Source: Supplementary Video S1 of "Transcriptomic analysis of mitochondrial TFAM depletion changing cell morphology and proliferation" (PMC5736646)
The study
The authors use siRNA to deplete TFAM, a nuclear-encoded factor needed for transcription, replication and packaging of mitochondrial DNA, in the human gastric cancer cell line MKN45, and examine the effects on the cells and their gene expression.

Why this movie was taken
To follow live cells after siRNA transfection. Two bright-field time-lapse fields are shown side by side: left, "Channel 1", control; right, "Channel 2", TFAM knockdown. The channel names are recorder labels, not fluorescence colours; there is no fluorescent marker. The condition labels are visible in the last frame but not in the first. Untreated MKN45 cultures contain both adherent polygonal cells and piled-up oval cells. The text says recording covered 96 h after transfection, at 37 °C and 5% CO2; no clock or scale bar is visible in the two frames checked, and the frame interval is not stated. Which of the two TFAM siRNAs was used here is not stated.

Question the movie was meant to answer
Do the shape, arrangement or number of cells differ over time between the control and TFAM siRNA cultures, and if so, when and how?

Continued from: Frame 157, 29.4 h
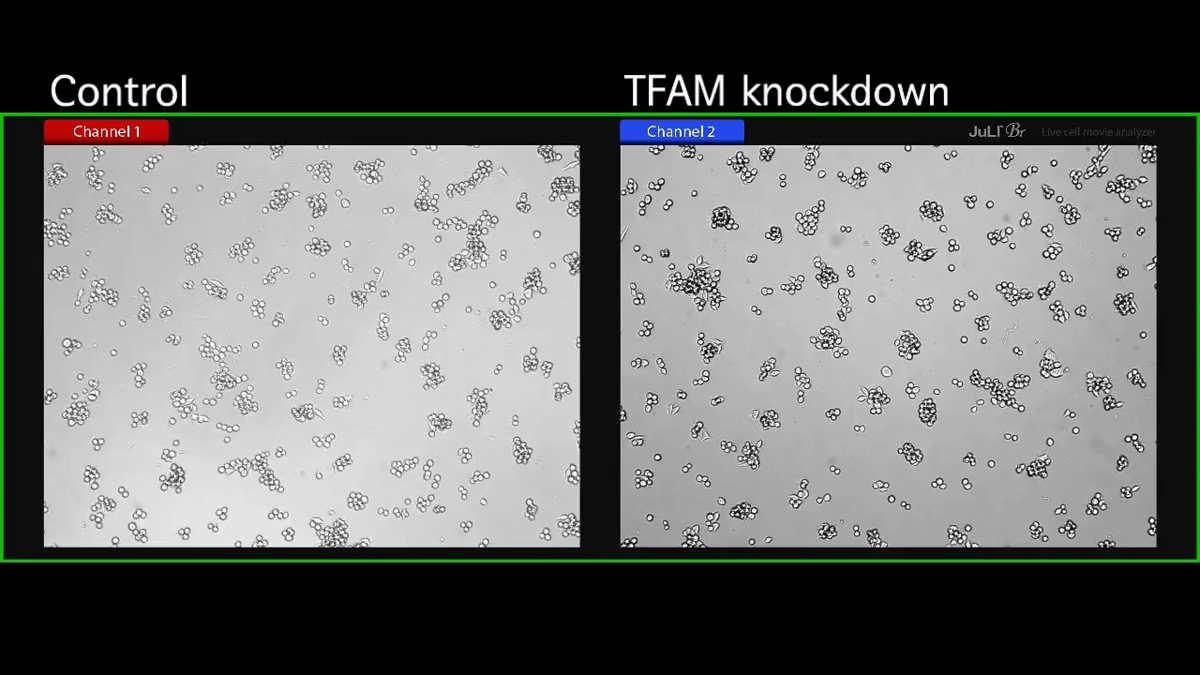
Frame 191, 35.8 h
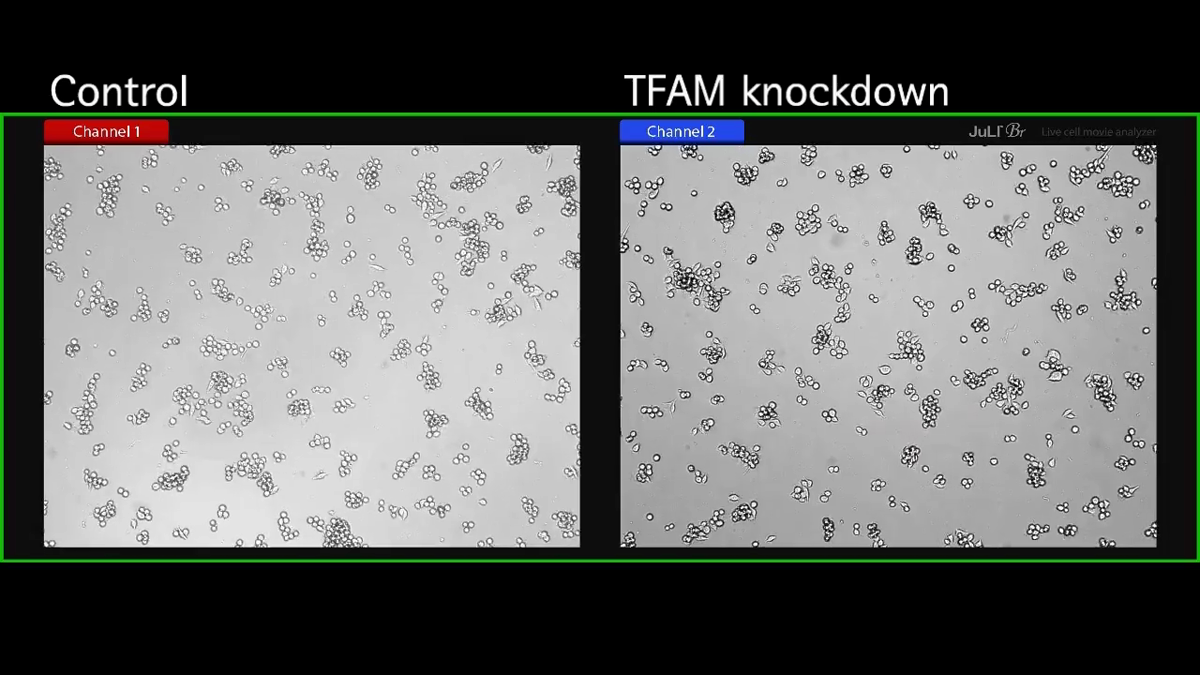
Traction on the dish is now starting to loosen the clumps that cohesion had packed. In the TFAM siRNA culture, one compact, rounded cluster opens from about 31 h into a looser array with elongated members, and another stretches into a column. A small clump puts out a tapered cell from about 31.4 h that extends away but stays close to its neighbours, probably by actin-driven spreading held back by cell-cell bonds.

Cohesion still acts at longer range: a clump lengthens toward a nearby chain, and the two are joined by about 33.7 h. Anchorage remains uneven, because another clump swings upright between 29.4 and 31.4 h without scattering. The large oval cell whose clefts had closed persists and looks slightly pointed by 35.8 h, so it is alive and beginning to flatten.

Control clumps also elongate and merge into columns, and slender cells lie among them. An isolated round knockdown cell divides at about 31.1 h, and one small knockdown group seems to gain cells after 33.7 h. A shape difference is beginning: the two cultures started with nearly equal numbers of recognisable round cells, and the control now holds about 420 against about 320 in the knockdown, while cells cover a similar share of both fields.

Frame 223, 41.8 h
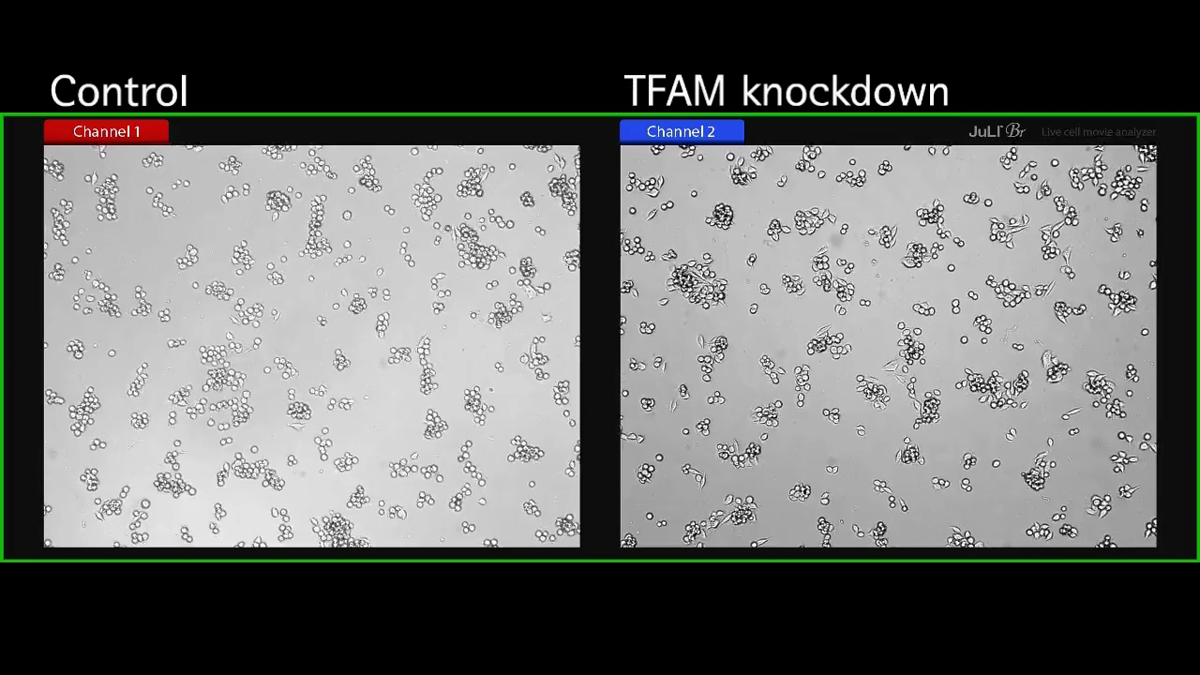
Spreading and traction are gaining on cohesion, more visibly in the TFAM siRNA culture. Its cells now extend from many clump margins: spindles fringe the largest clump, and a compact group opens sideways by 38.8 h while one member draws out into a long tapered process that persists. Beside another clump a spindle lies clear of its neighbours by 40.8 h, so some cells probably crawl free once their grip on the dish exceeds their cell-cell bonds. The branched chain also reshapes into separate small groups. Cohesion still wins elsewhere, since one dark, rounded clump stays packed throughout.

The large grey oval cell stretches into a pointed form by 41.8 h, further evidence that it is alive and spreading.

Control groups mostly remain round-celled, lengthening or merging into columns, with few slender cells. The shape difference is widening: about 450 recognisable round cells remain in the control against about 320 in the knockdown. The control's weaker contrast cannot explain it, because round cells are just as recognisable there. The timing suits slow loss of TFAM, perhaps with mitochondrial stress signalling altering adhesion, but one field per condition cannot show the cause. A difference in number is not evident.

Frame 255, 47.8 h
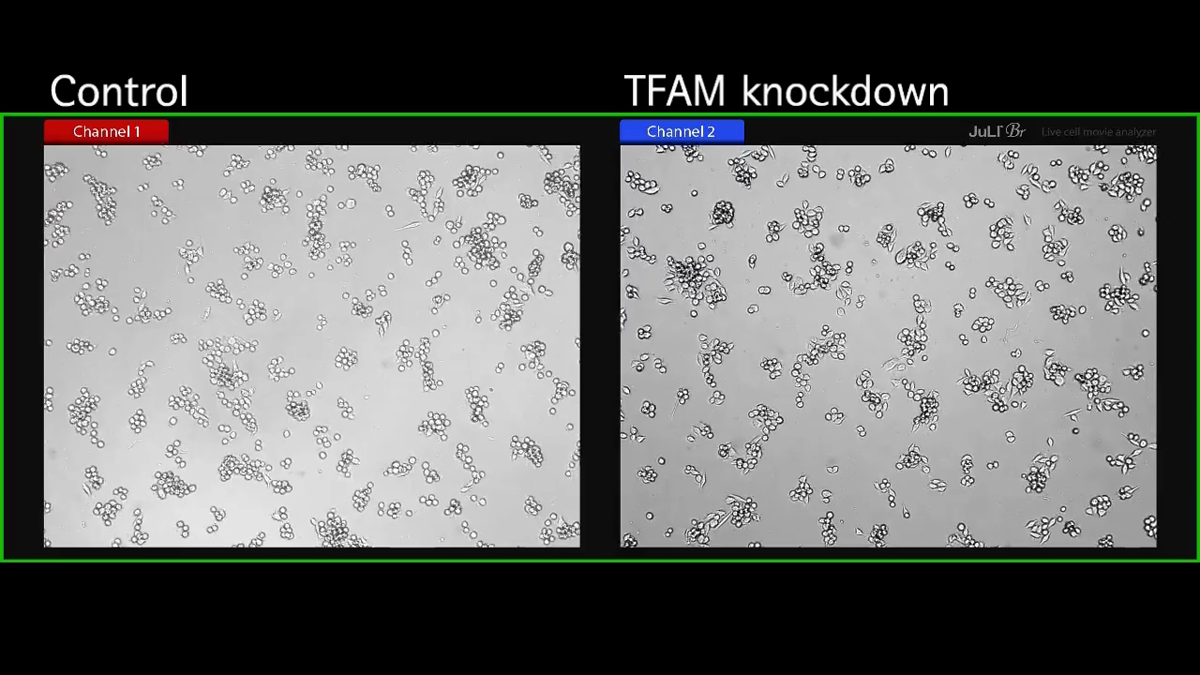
Crawling and cohesion are now working together in the TFAM siRNA culture, so cells are redistributed between groups as well as spread from them. Two central groups join by about 45.7 h, and a smaller neighbour is linked in by 46.9-47.8 h. Meanwhile, tapered cells peel off the lower edge of this aggregate from 44.8 h and remain apart. Cells also fan out around the largest clump, while one lower clump loosens into parts. Even the tightly packed, rounded clump puts out short points at its base by 45.7 h, though it stays compact.

A spindle beside a small group makes contact by 43.9 h and keeps a long, thin tail. Its rear adhesion probably holds while the body is pulled toward the group.

Control cells now also form clear spindles, including one long, isolated cell, and their groups elongate. Spreading is therefore not exclusive to the knockdown, but the balance differs: about 500 recognisable round cells in the control against about 300. Both populations keep dividing, with isolated round cells cleaving into pairs at about 42 h in the control and at 45.3 and 46.3 h in the knockdown, so division has not stopped 46 h into TFAM siRNA treatment. A difference in number is not evident.

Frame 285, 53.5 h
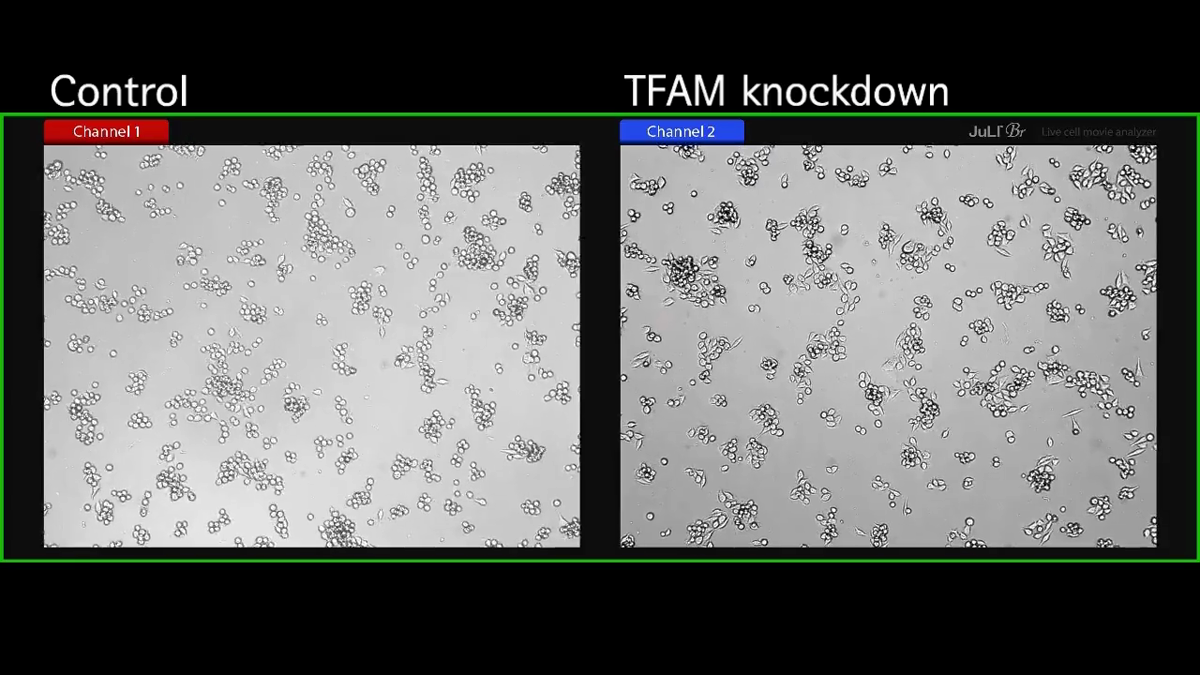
Anchorage in the TFAM siRNA culture is now widespread but still dynamic, with cells extending, joining and letting go within hours. The long tail on the small central-left group thins, becomes beaded at about 49.5 h and is gone by 49.7 h, just as one cell separates from the group. This fits a rear adhesion that finally released or a tail that broke up. A neighbouring chain reaches toward the largest clump and bridges to it by about 51.6-52.5 h. The link looks thinner or broken by 53.5 h, so it was probably under tension with few cell contacts. Below, a small loose group flattens into tapered cells by 50.6 h and stays spread, while spindles still fringe the larger arrays. The dark, rounded clump remains packed despite short points at its edge.

Control cells behave similarly but in smaller numbers: slender cells stretch between two clumps from about 49.7 to 51.6 h, then become less obvious, while a large clump tightens. The control still holds about 485 recognisable round cells against about 285, so the knockdown is clearly more spread. Round cells cleave into pairs in the control at about 49.6 h and in the knockdown at 53 h, so both keep dividing; a difference in number is not evident.

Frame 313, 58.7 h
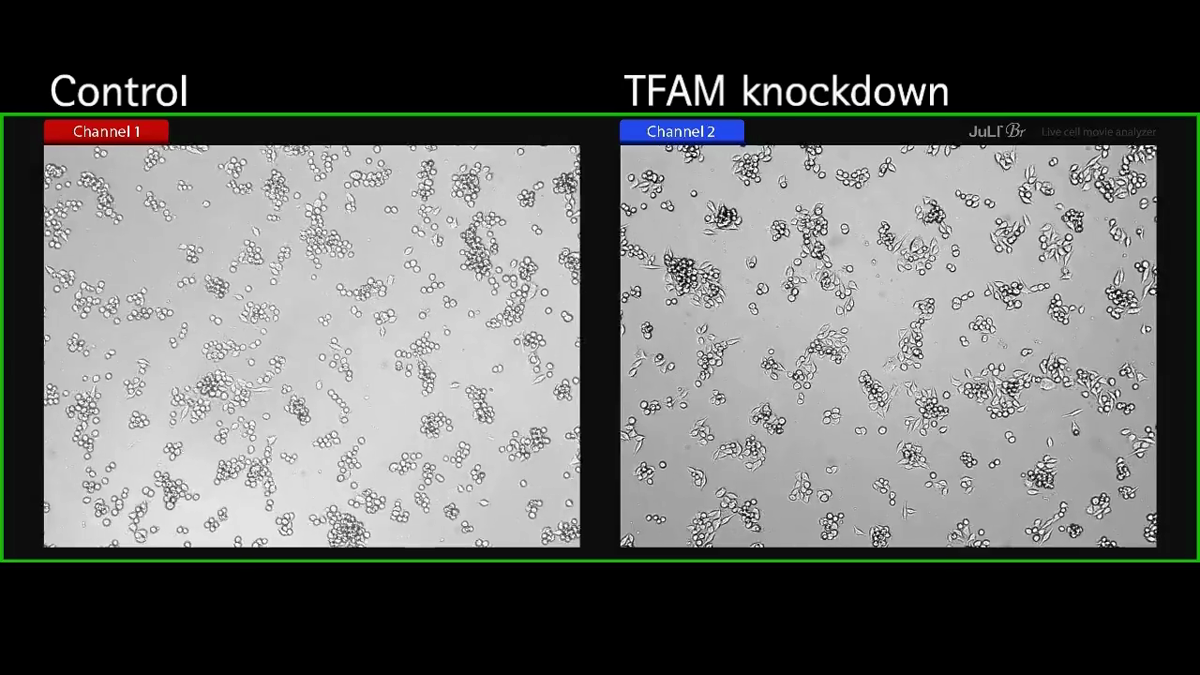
Control cells are now visibly remodelling their groups, with cohesion and traction pulling against each other much as in the TFAM siRNA culture. One small control group opens into an arch at 54.4 h and parts by 55.2 h, while a compact clump stretches into a long column by 57.8 h, with a slender cell alongside. Another clump loses most of its spiky fringe between 55.2 and 57.0 h as it changes shape, so its spreading is short-lived, probably because cell-cell pull or weak adhesion lets the margin cells retract. An isolated spindle nearby stays extended from 53.5 to 57.8 h, so control cells can also hold the dish for hours.

One control cell appears as a large oval at 56.1 h and a tight doublet from 57.0 h, possibly a division, though two overlapping cells could look similar.

The knockdown keeps many more tapered cells around its groups, and its dark clump stays packed. By 58.7 h it has about 300 recognisable round cells against about 500 in the control, although cells cover a similar share of both fields. The difference in spreading is therefore no longer slight, and contrast does not account for it; no clear difference in number is evident.

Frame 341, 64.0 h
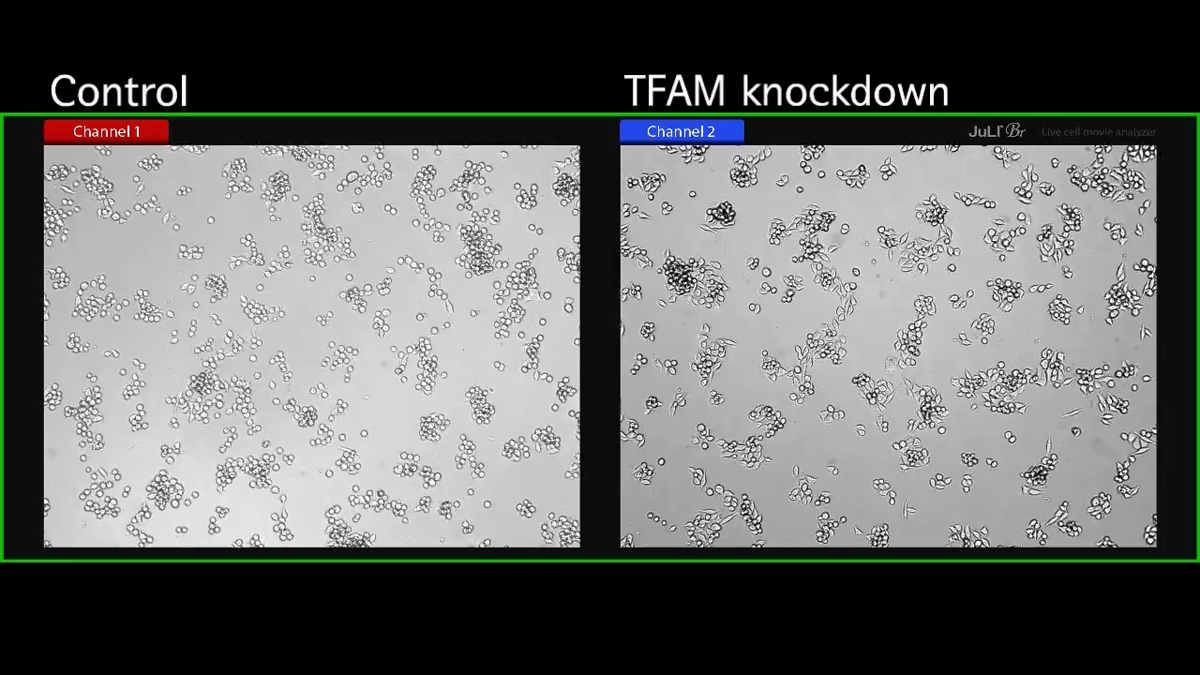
In the TFAM siRNA culture, cells are sorting into packed cores and more firmly attached margins. The dark, rounded clump loses most of its irregular edge as it tightens by 62.3 h, while spindles lie along its base, clearest at 61.4-63.1 h. Cells there probably grip the dish and slip from the core, whose members stay bound to one another. The largest clump likewise keeps a dark, piled core beside a broad apron of flatter, tapered cells, and a small group nearby loosens into separate cells by 61.4-62.3 h.

Spreading remains reversible: elongated cells beside another group become two rounded, touching cells by about 61.4 h. Since more than one elongated cell seems present at the start, retraction is likelier than division. Elsewhere an isolated round knockdown cell does divide, elongating at 61.7 h and forming a pair by 61.9 h.

Control groups remain mainly round-celled, and the central one looks broader by 64.0 h, from recruitment, rearrangement or growth. The knockdown now has only about half as many recognisable round cells as the control, about 275 against 540, on a similar covered area, so the shape difference is large; no clear number difference is established.

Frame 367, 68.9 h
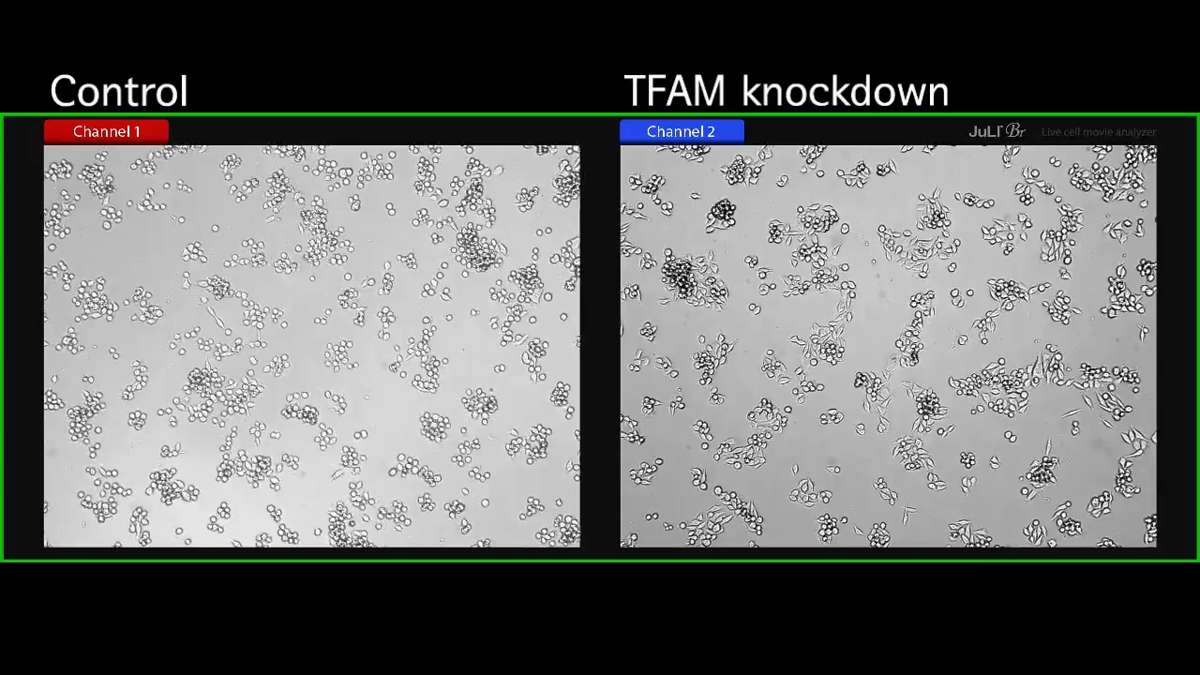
Spreading and rounding up now alternate within hours at the same clump margins in the TFAM siRNA culture. A long spindle standing on the largest clump's upper edge has held its shape since before this interval and is still extended at 68.1 h, but by 68.3 h, within about 11 minutes, it has become a large sphere, which stays round to 68.9 h. Such abrupt rounding suggests that its adhesions let go together, as at entry to mitosis, although no cleavage has followed yet and simple retraction is possible. A fringed group below it also rounds and tightens by 68.9 h. Elsewhere spreading advances: a small group beside that one becomes tapered from about 66.4 h, and tall spindles fan out along the elongated aggregate on the far side of the culture, reaching toward its neighbouring chain.

Control cells do the same on a smaller scale, with slender cells at one large clump's edge and a thin spindled chain by 68.9 h. One isolated control cell turns from a smooth sphere to a rough, irregular body by 68.1-68.9 h, possibly blebbing and dying.

The knockdown still carries many more spread margins, with about half the control's recognisable round cells, but a difference in number is not established.

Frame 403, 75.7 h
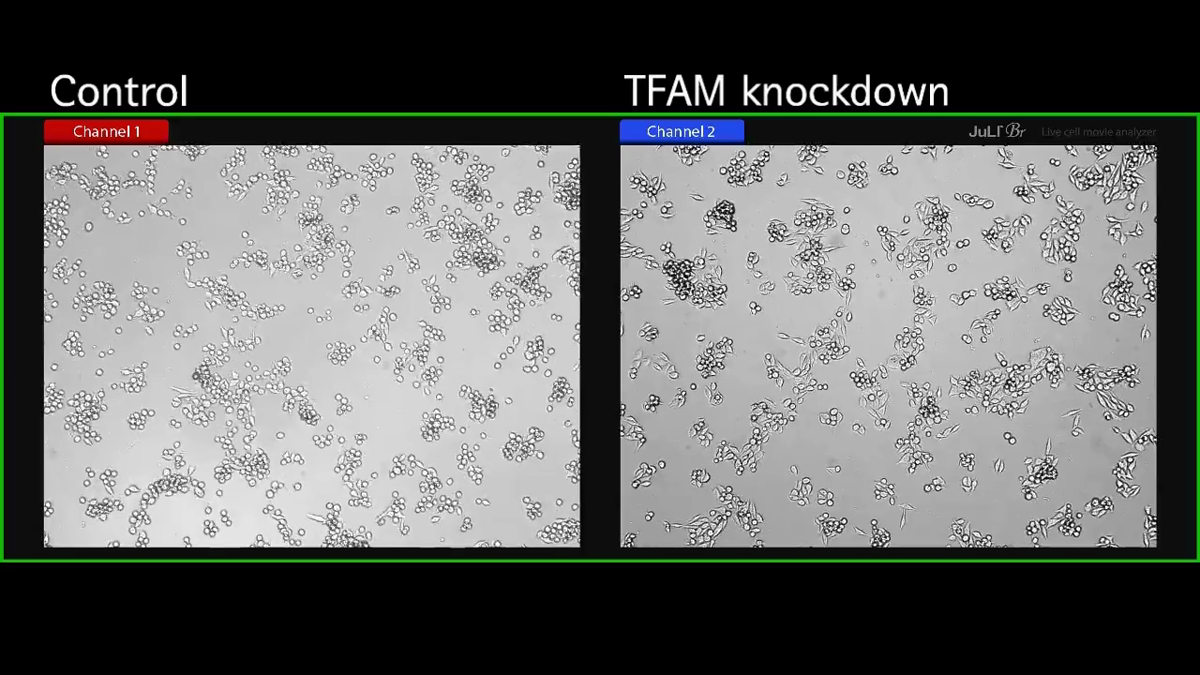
Control cells are now pulling their groups into longer, connected arrays, so traction on the dish is helping cohesion build bridges. One compact control clump stretches from about 71 h and joins its neighbour by 73.4 h, with a tapered cell anchored at its free end. A second, dark clump becomes linked to the largest central group by a string of cells by 73.4-75.7 h. Long, thin processes extend from that group's edge by 72.3 h and persist to 75.7 h, so control cells can also hold stretched adhesions for hours. Holding a spread shape is therefore not unique to the knockdown; what differs is how many cells do it. Adhesions still turn over: a neighbouring long spindle shortens by 73.4-74.5 h, leaving shorter tapered cells there.

In the TFAM siRNA culture, two dark central groups loosen as cells spread from them, while the tall spindles on the elongated aggregate become shorter or less obvious by 75.7 h. The largest clump keeps its piled core. Tapered cells remain far more widespread here, with about 305 recognisable round cells against about 540 in the control, but no clear difference in number is established.

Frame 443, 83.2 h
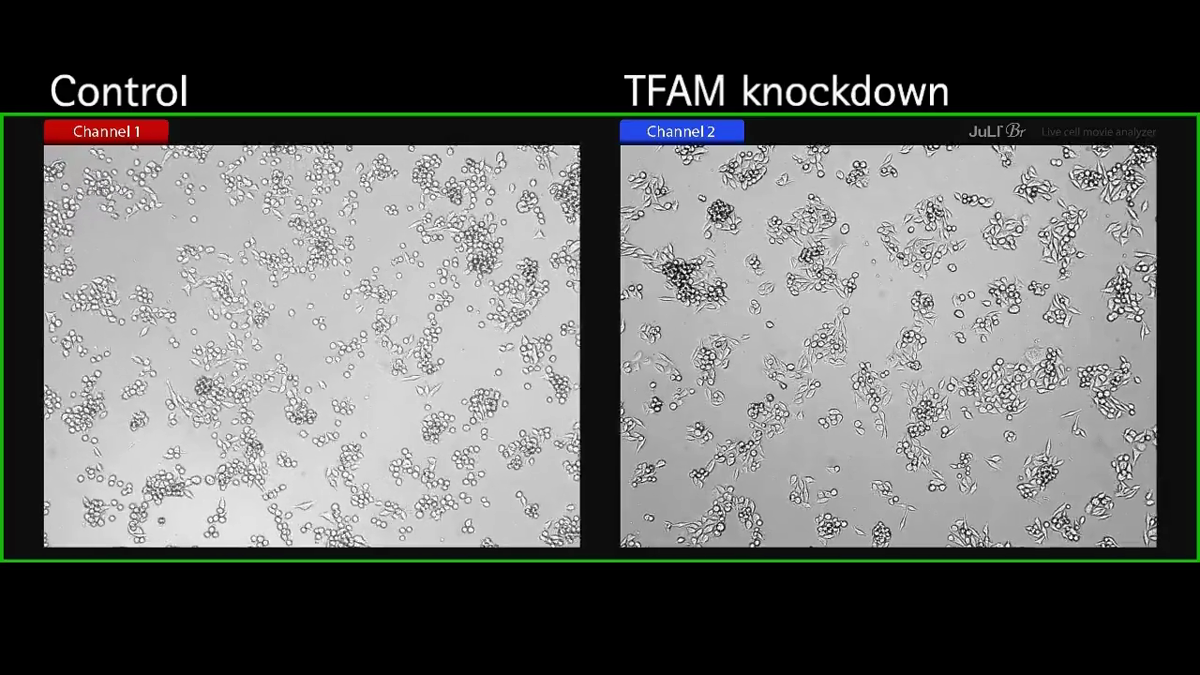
Some control cells now spread from their clumps for hours at a time, yet most stay round, so the two cultures remain very different in how they grip the dish. Along one edge of a large control clump, tapered cells appear by 78.1 h and lengthen by 79.4 h, and spindles remain there at 83.2 h. A neighbouring clump joins a small group below it by about 77-78 h, then becomes fringed with slender cells, while spindles also come to lie clear of a lower group from about 79.4 h. Actin-driven protrusion probably pulls these margin cells outward. Traction is not needed for every change: a compact control group opens into a chain of mostly round cells by 79.4 h, so its bonds seem to be rearranging.

In the TFAM siRNA culture the packed clump and piled core persist, and round cells are at their scarcest so far, about 250 recognisable against about 575 in the control. Some rounding is mitotic: an isolated spindle, extended for hours, is a sphere by 81.7 h and cleaves into two at 83.2 h. So a spread knockdown cell can release its adhesions and still complete division. A round control cell divides at about 79.7 h. Piling prevents a reliable comparison of number.

